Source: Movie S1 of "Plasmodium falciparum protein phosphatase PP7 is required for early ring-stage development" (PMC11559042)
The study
The authors made a P. falciparum line (PP7-HA:loxP) in which rapamycin (RAP) induces removal of the part of the PP7 gene encoding the phosphatase domain and everything after it, and test what this does to the parasite in cultured human red blood cells. Controls receive only the solvent, DMSO.

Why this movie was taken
It is the egress assay, egress being release of parasites (merozoites) from the host red cell. Highly synchronous, Percoll-purified schizonts were held for 4 h with the PKG inhibitor C2, which arrests egress, then put in fresh medium without C2 at 37°C and filmed immediately. Both treatments share one field: DMSO-treated control parasites had their nuclei stained with Hoechst (blue); RAP-treated parasites are unstained, seen only in DIC (grey). DIC images were taken every 10 s for 30 min; fluorescence only every 2 min to limit bleaching. Scale bar 10 µm.

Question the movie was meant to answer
After the block is removed, do blue (control) and unstained (RAP-treated) schizonts behave alike or differently with respect to egress, in timing, appearance and proportion?

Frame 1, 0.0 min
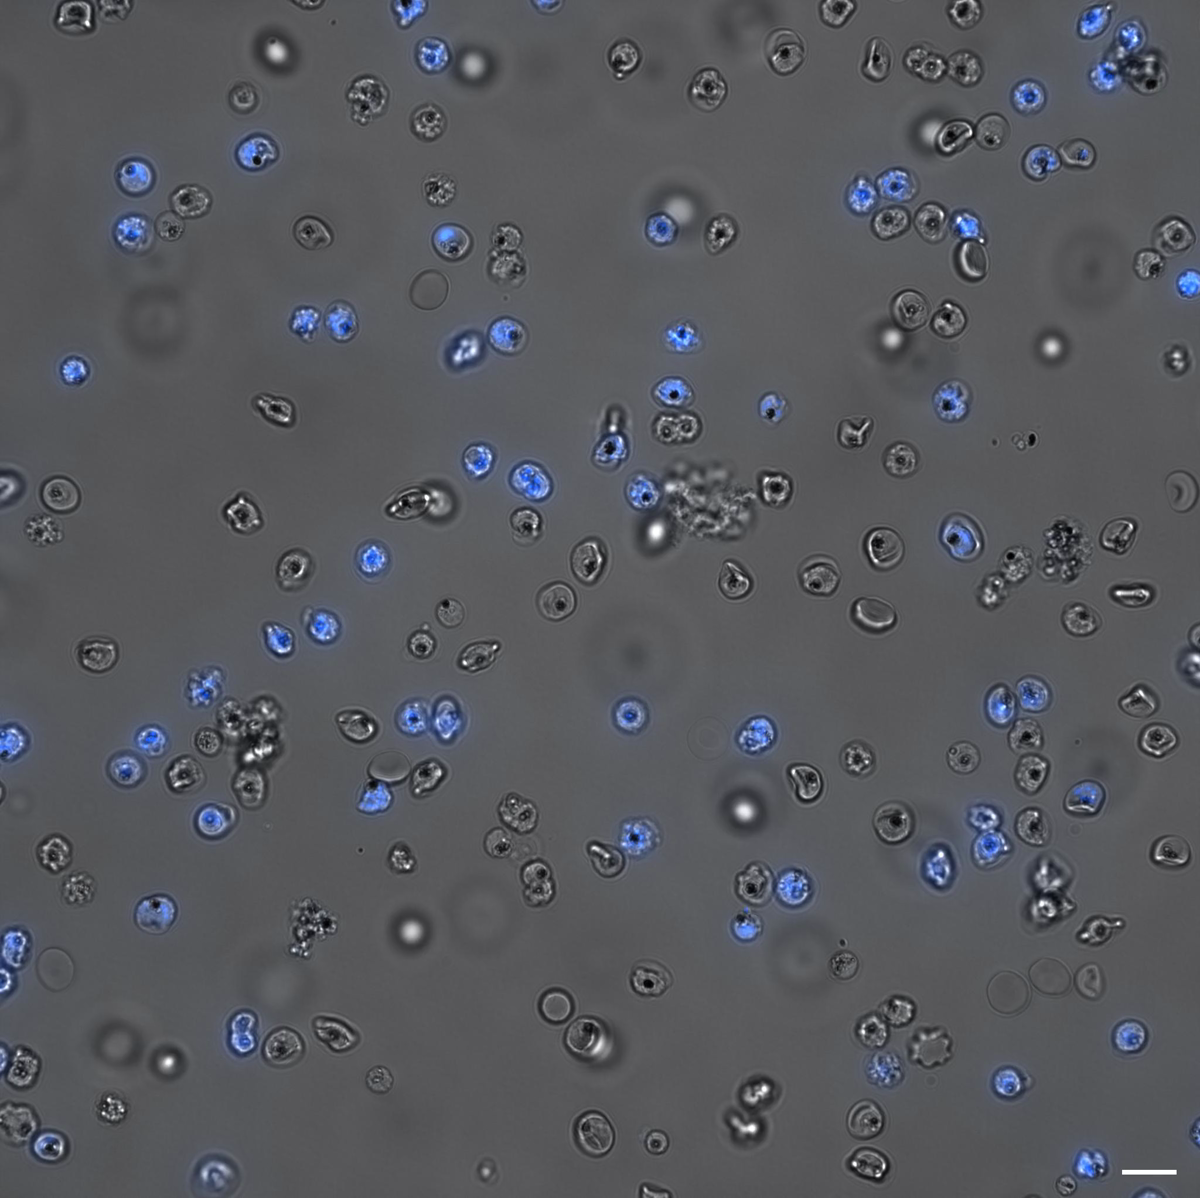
Each infected red cell here holds a schizont, in which daughter merozoites develop inside a parasitophorous vacuole, itself enclosed by the host cell membrane. The dark spot in most cells is haemozoin, the crystallised waste of haemoglobin digestion. Known from other work, cGMP activates the kinase PKG, which drives calcium release and discharge of the protease SUB1 into the vacuole. The vacuole then ruptures, and the host membrane breaks shortly afterwards, scattering merozoites. C2 holds PKG off, so washing it out starts both populations together. The experiment asks whether parasites lacking the PP7 phosphatase domain can still run this programme.

Most schizonts of both kinds are still enclosed, as expected so soon after washout. Hoechst marks control DNA, resolving into several nuclei in many cells, consistent with multinucleate schizonts. Unlabelled cells with pigment are the RAP-treated parasites; pale, pigment-free discs are probably uninfected cells or ghosts and should not be counted as failures. Many RAP-treated parasites sit in angular or indented host cells with a visible rim, whereas controls more often look compact, but both vary, so one frame cannot establish a maturation difference. A few granular clusters already lack a clear enclosing membrane, perhaps from earlier rupture or handling damage, and give no egress timing.

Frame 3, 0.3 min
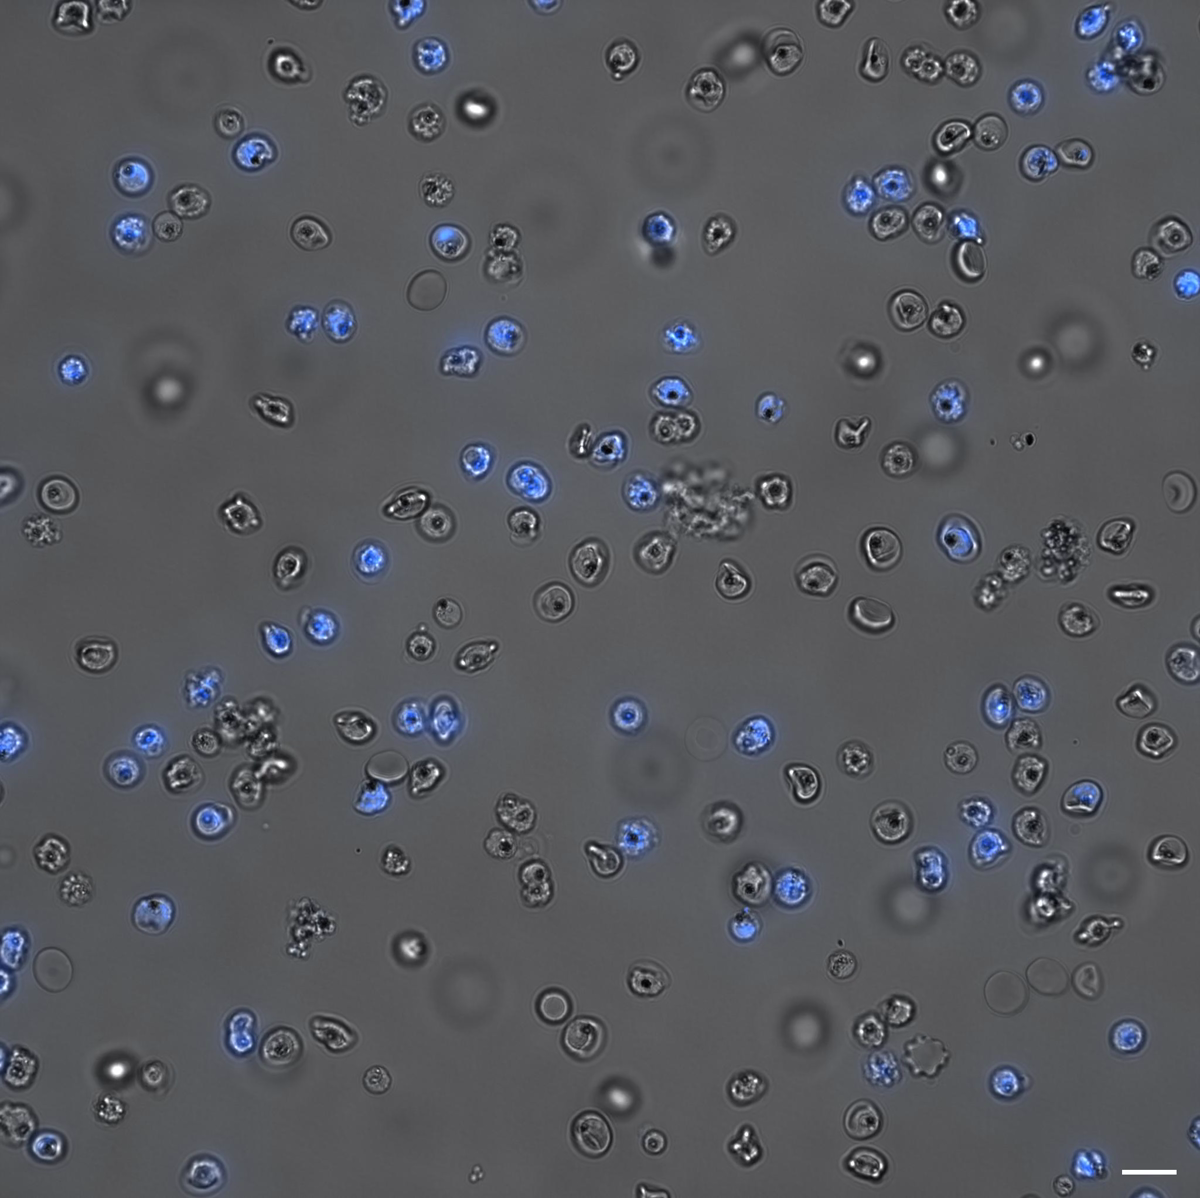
Neither population has begun egress in these 20 seconds. The schizonts that can be followed keep their outlines and central haemozoin, and no enclosed cell, stained or unstained, bursts or scatters merozoites. What changes is settling: dense, pigment-laden infected cells sink onto the glass, so several blurred bright spots resolve into intact, pigmented cells, including one beside the large granular cluster in mid-field. These are arrivals, not cells changing state. The unstained newcomers look RAP-treated, but should be assigned provisionally until the next Hoechst image, because fluorescence is taken only every 2 min.

The lack of response fits the biology. C2 must first leave the parasite, and PKG must then drive calcium release, SUB1 discharge and proteolysis before membranes fail, which in other studies takes minutes. This silence therefore does not separate control from RAP-treated parasites. The granular clusters present at the start also persist without visibly dispersing, consistent with their having formed before filming.

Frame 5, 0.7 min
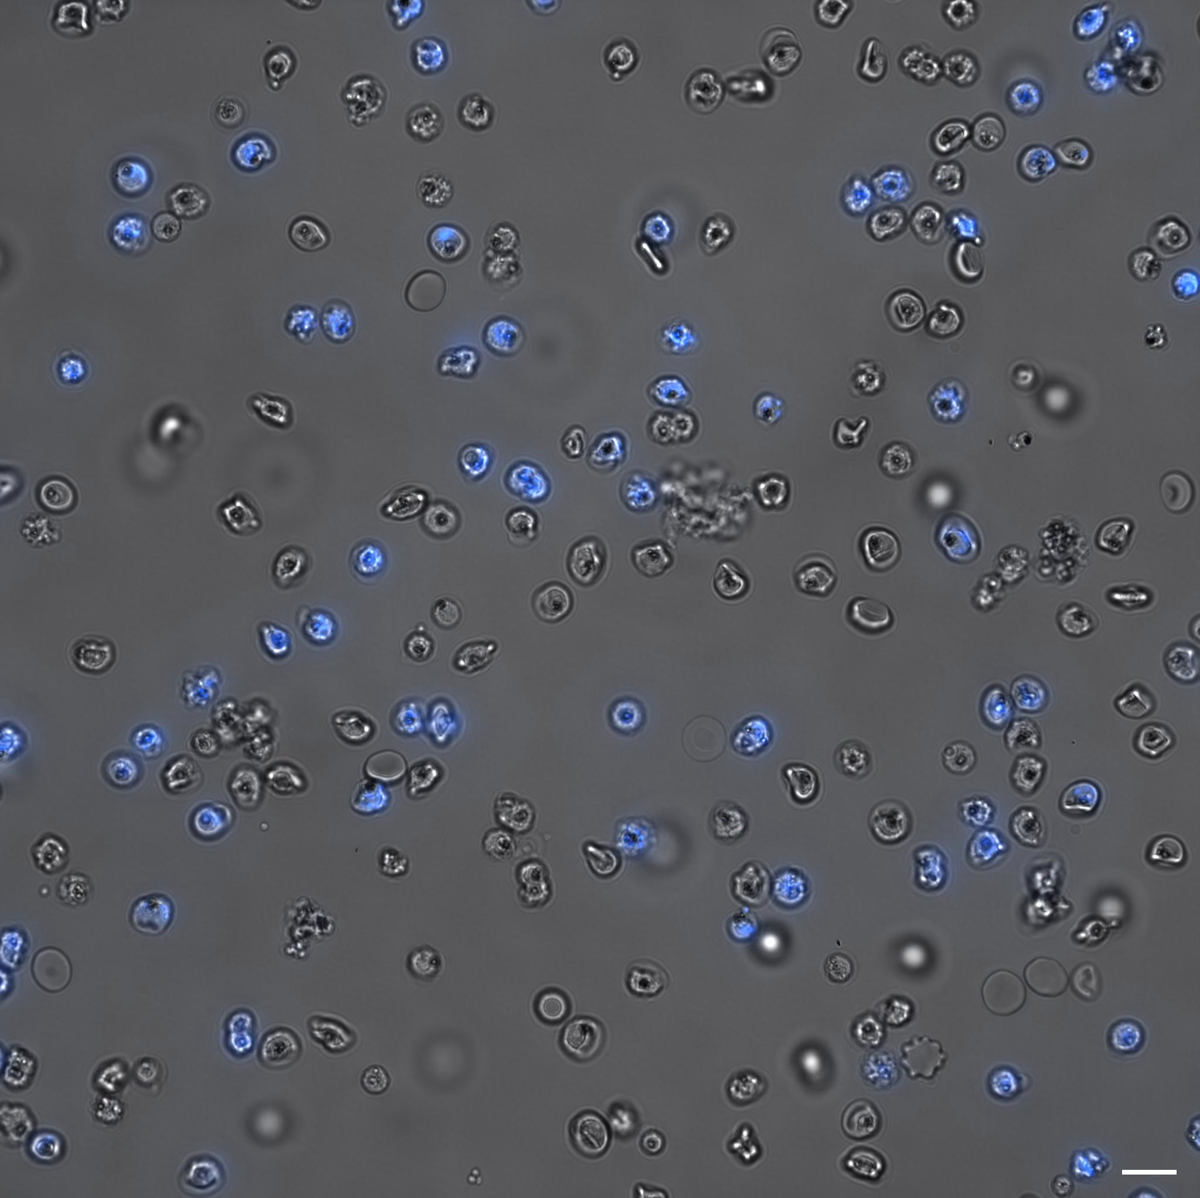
Egress has still not begun in either population 40 seconds into filming. Every enclosed schizont that can be followed, Hoechst-stained control or unstained, keeps its boundary and its condensed haemozoin, and none swells, bursts or sheds merozoites. Both groups are therefore still upstream of membrane rupture. PKG may already be recovering as C2 leaves and SUB1 discharge may be under way, but DIC would not reveal those steps, so the quiet outlines do not show that signalling is off in either line.

Red cells continue to sediment onto the glass. Several blurred bodies sharpen into intact cells with dark pigment, while a slender cell landing against a stained schizont is probably a red cell seen edge-on rather than an egress product. These arrivals enlarge the set that can be scored, but those lacking Hoechst signal cannot yet be called RAP-treated, because the fluorescence has not been refreshed. The granular clusters remain in place, which again suggests they predate filming.

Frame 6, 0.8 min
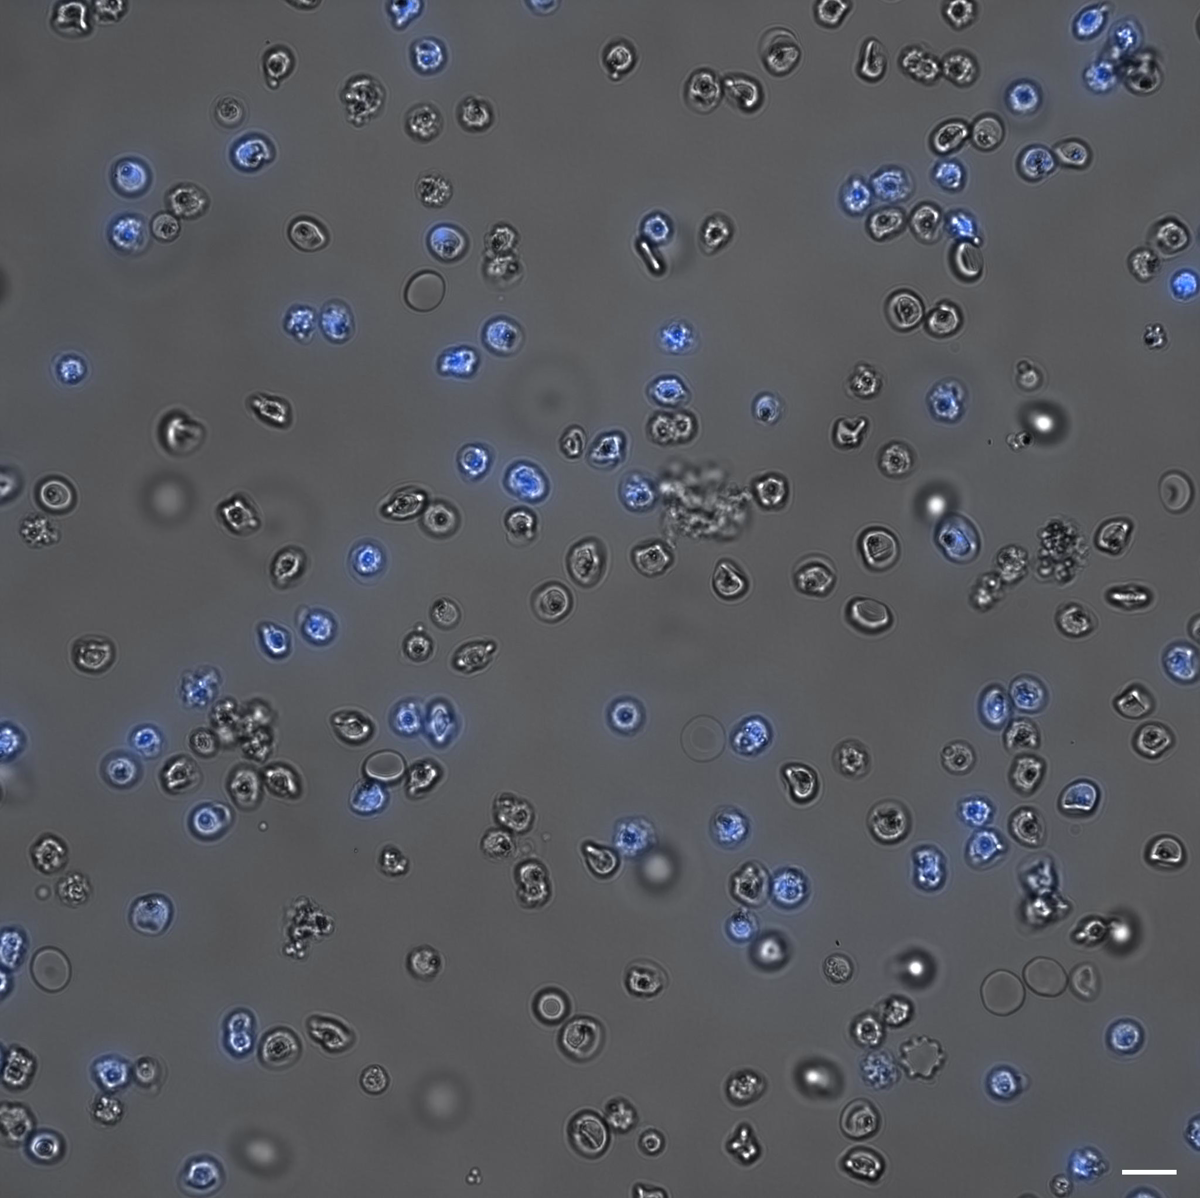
Both populations remain before membrane rupture. The enclosed schizonts that can be followed, stained or unstained, keep their boundaries and central haemozoin, and none sheds merozoites, so any restart of PKG signalling has not yet produced visible egress in either line.

What has changed is identity, because the Hoechst image has evidently been refreshed. Several recently settled or resettled schizonts that looked unlabelled now show nuclear signal, including one above the stained/unstained pair in the lower field and one in the upper-right group. Their abrupt, simultaneous labelling in unchanged cells reflects a new fluorescence exposure, not DNA replication or dye uptake. They are controls, which corrects the earlier impression that the unstained newcomers looked RAP-treated. The newcomer beside the large granular cluster stays unstained, supporting RAP-treated status for that one.

Red cells are still settling, so the latest arrivals will need the next Hoechst image before they are scored.

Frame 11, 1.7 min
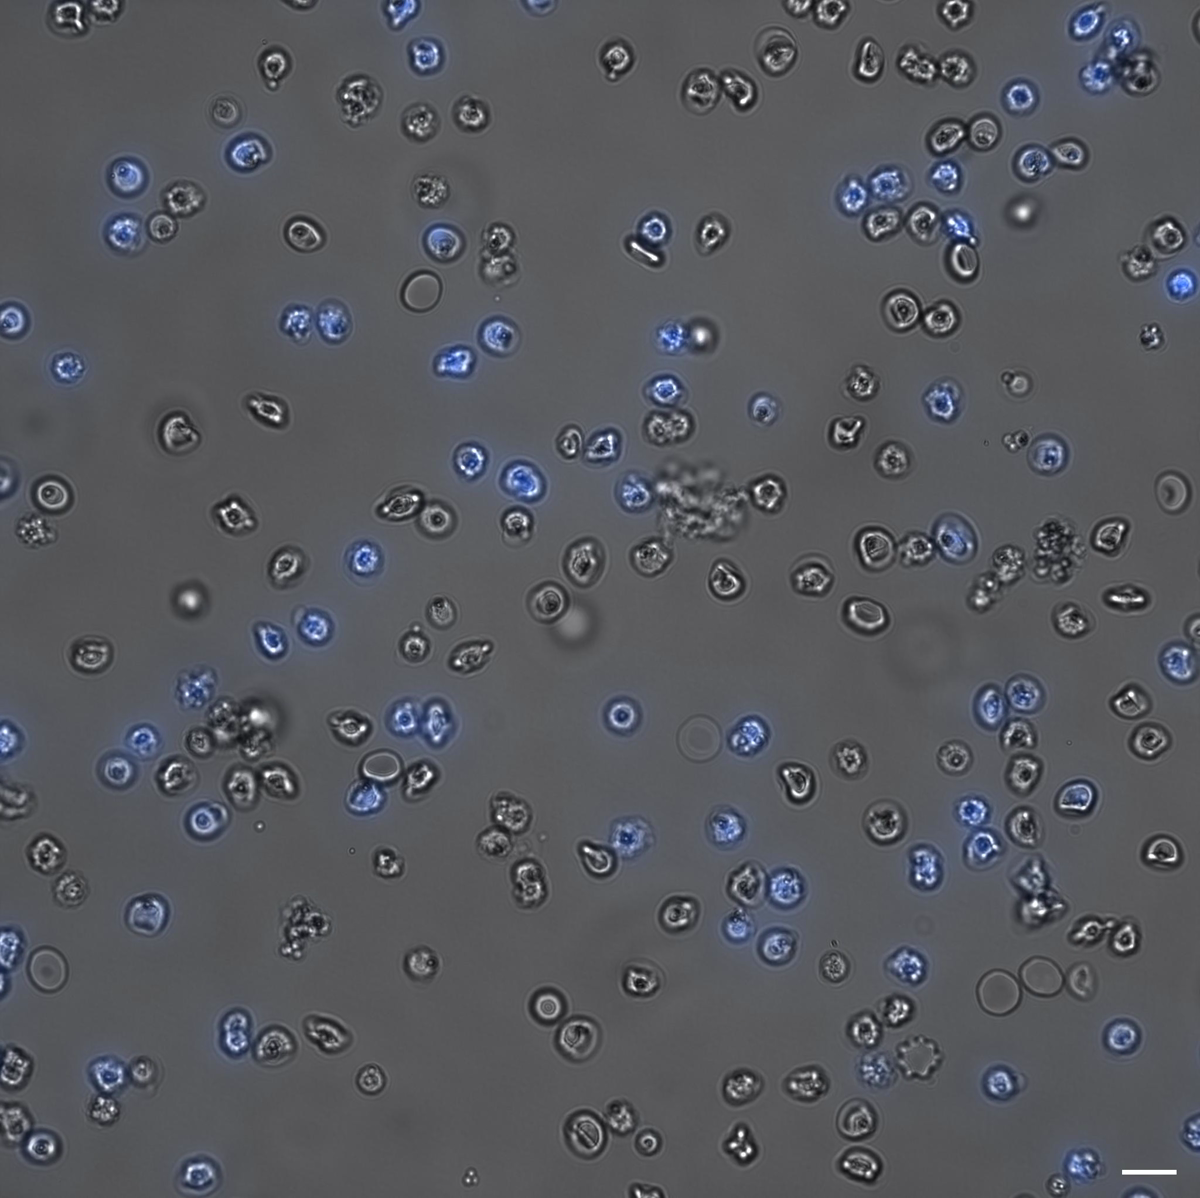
Neither population has yet broken out. Through this interval the enclosed schizonts that can be followed, Hoechst-stained controls and unstained RAP-treated parasites alike, keep their outlines and condensed haemozoin, with no swelling or merozoite scatter. Both are therefore still somewhere between C2 washout and membrane rupture. PKG signalling and SUB1 discharge could be advancing silently, so the shared lag cannot tell us whether loss of PP7 matters. The loose, granular stained and unstained groups also stay put, giving no sign of a fresh burst.

The scorable population has grown as more infected cells settle. Several newcomers gained Hoechst signal only in the latest frame, including one at the left margin and one right of mid-field, identifying them as controls. Arrivals that remain unstained beside already-landed schizonts are probably RAP-treated. This second refresh comes about 50 s after the first, sooner than the stated 2 min, so an arrival's identity is settled within a minute of landing, soon enough to assign it before egress is expected.

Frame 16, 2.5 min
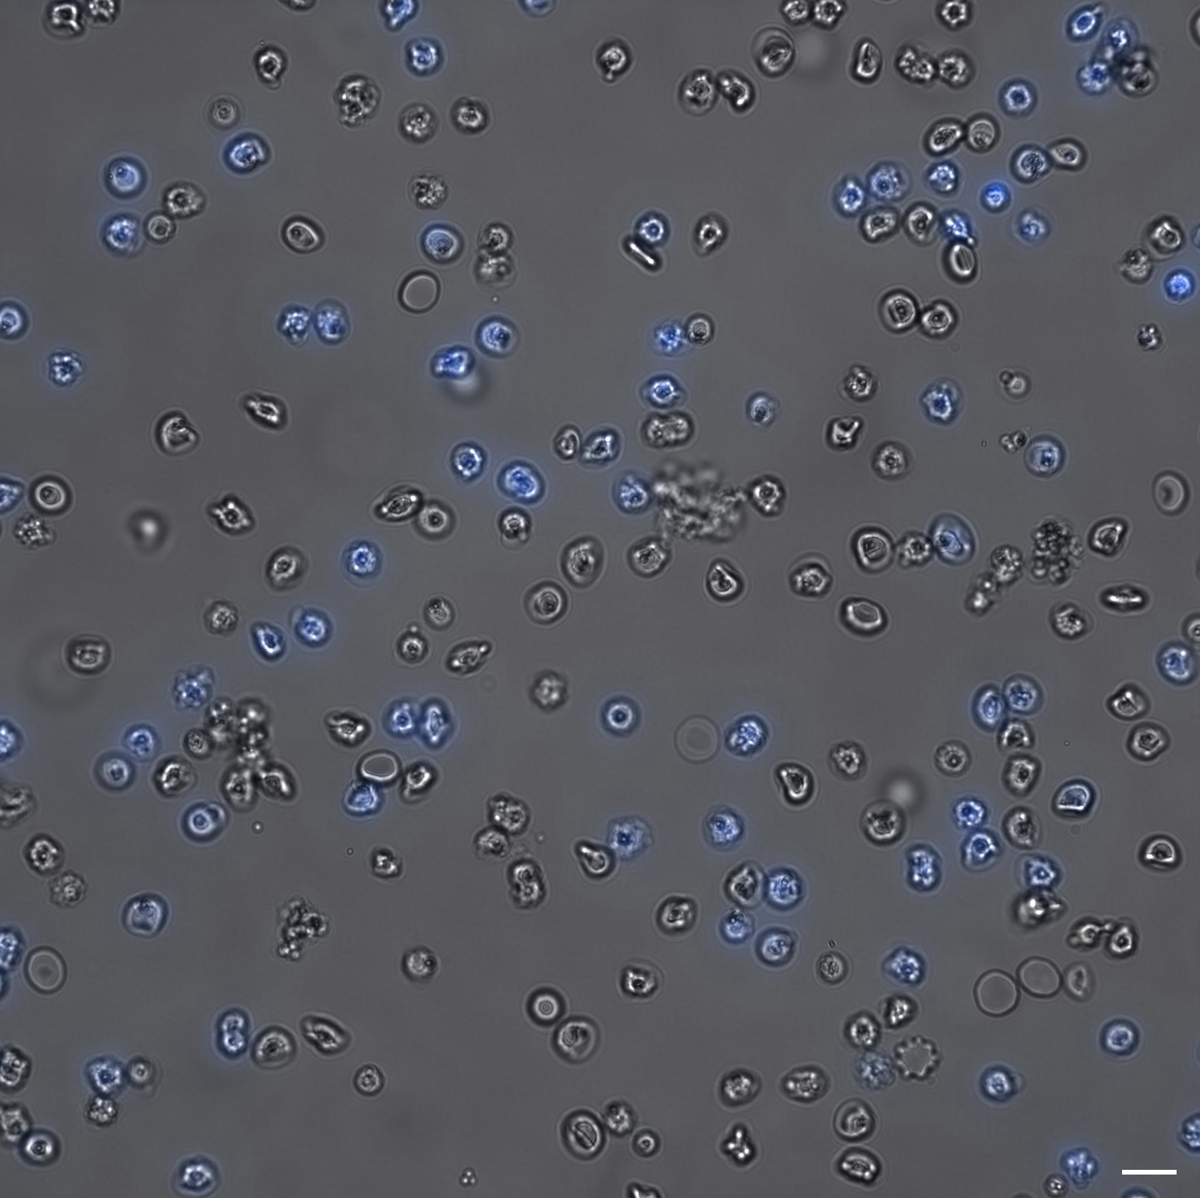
Neither population has reached membrane rupture, but one control shows a first change. The isolated Hoechst-stained schizont near the left edge is compact and even-edged at 1.7 min and becomes knobbly and granular by about 2.5 min. Its merozoites are becoming individually visible while it sheds none, which could be an early step in vacuole breakdown or only the cell turning on the glass. The other enclosed schizonts that can be followed, control or RAP-treated, keep their boundaries and condensed haemozoin, so the lines still share the lag after C2 removal. PKG and SUB1 could already be active without showing in DIC. The loose granular group at left gains only because out-of-focus bodies above it settle into it.

A new Hoechst exposure identifies two recent arrivals in the upper-right group as controls. The small pigmented cell that landed against a mid-field control stays unstained, so it is probably RAP-treated; its small, well-rimmed outline could also mean a less mature parasite. Hoechst has been refreshed about every 50 s. DIC frames 10 s apart add up to the stated 30 min, so the time labels are probably right and fluorescence was simply taken more often than described.

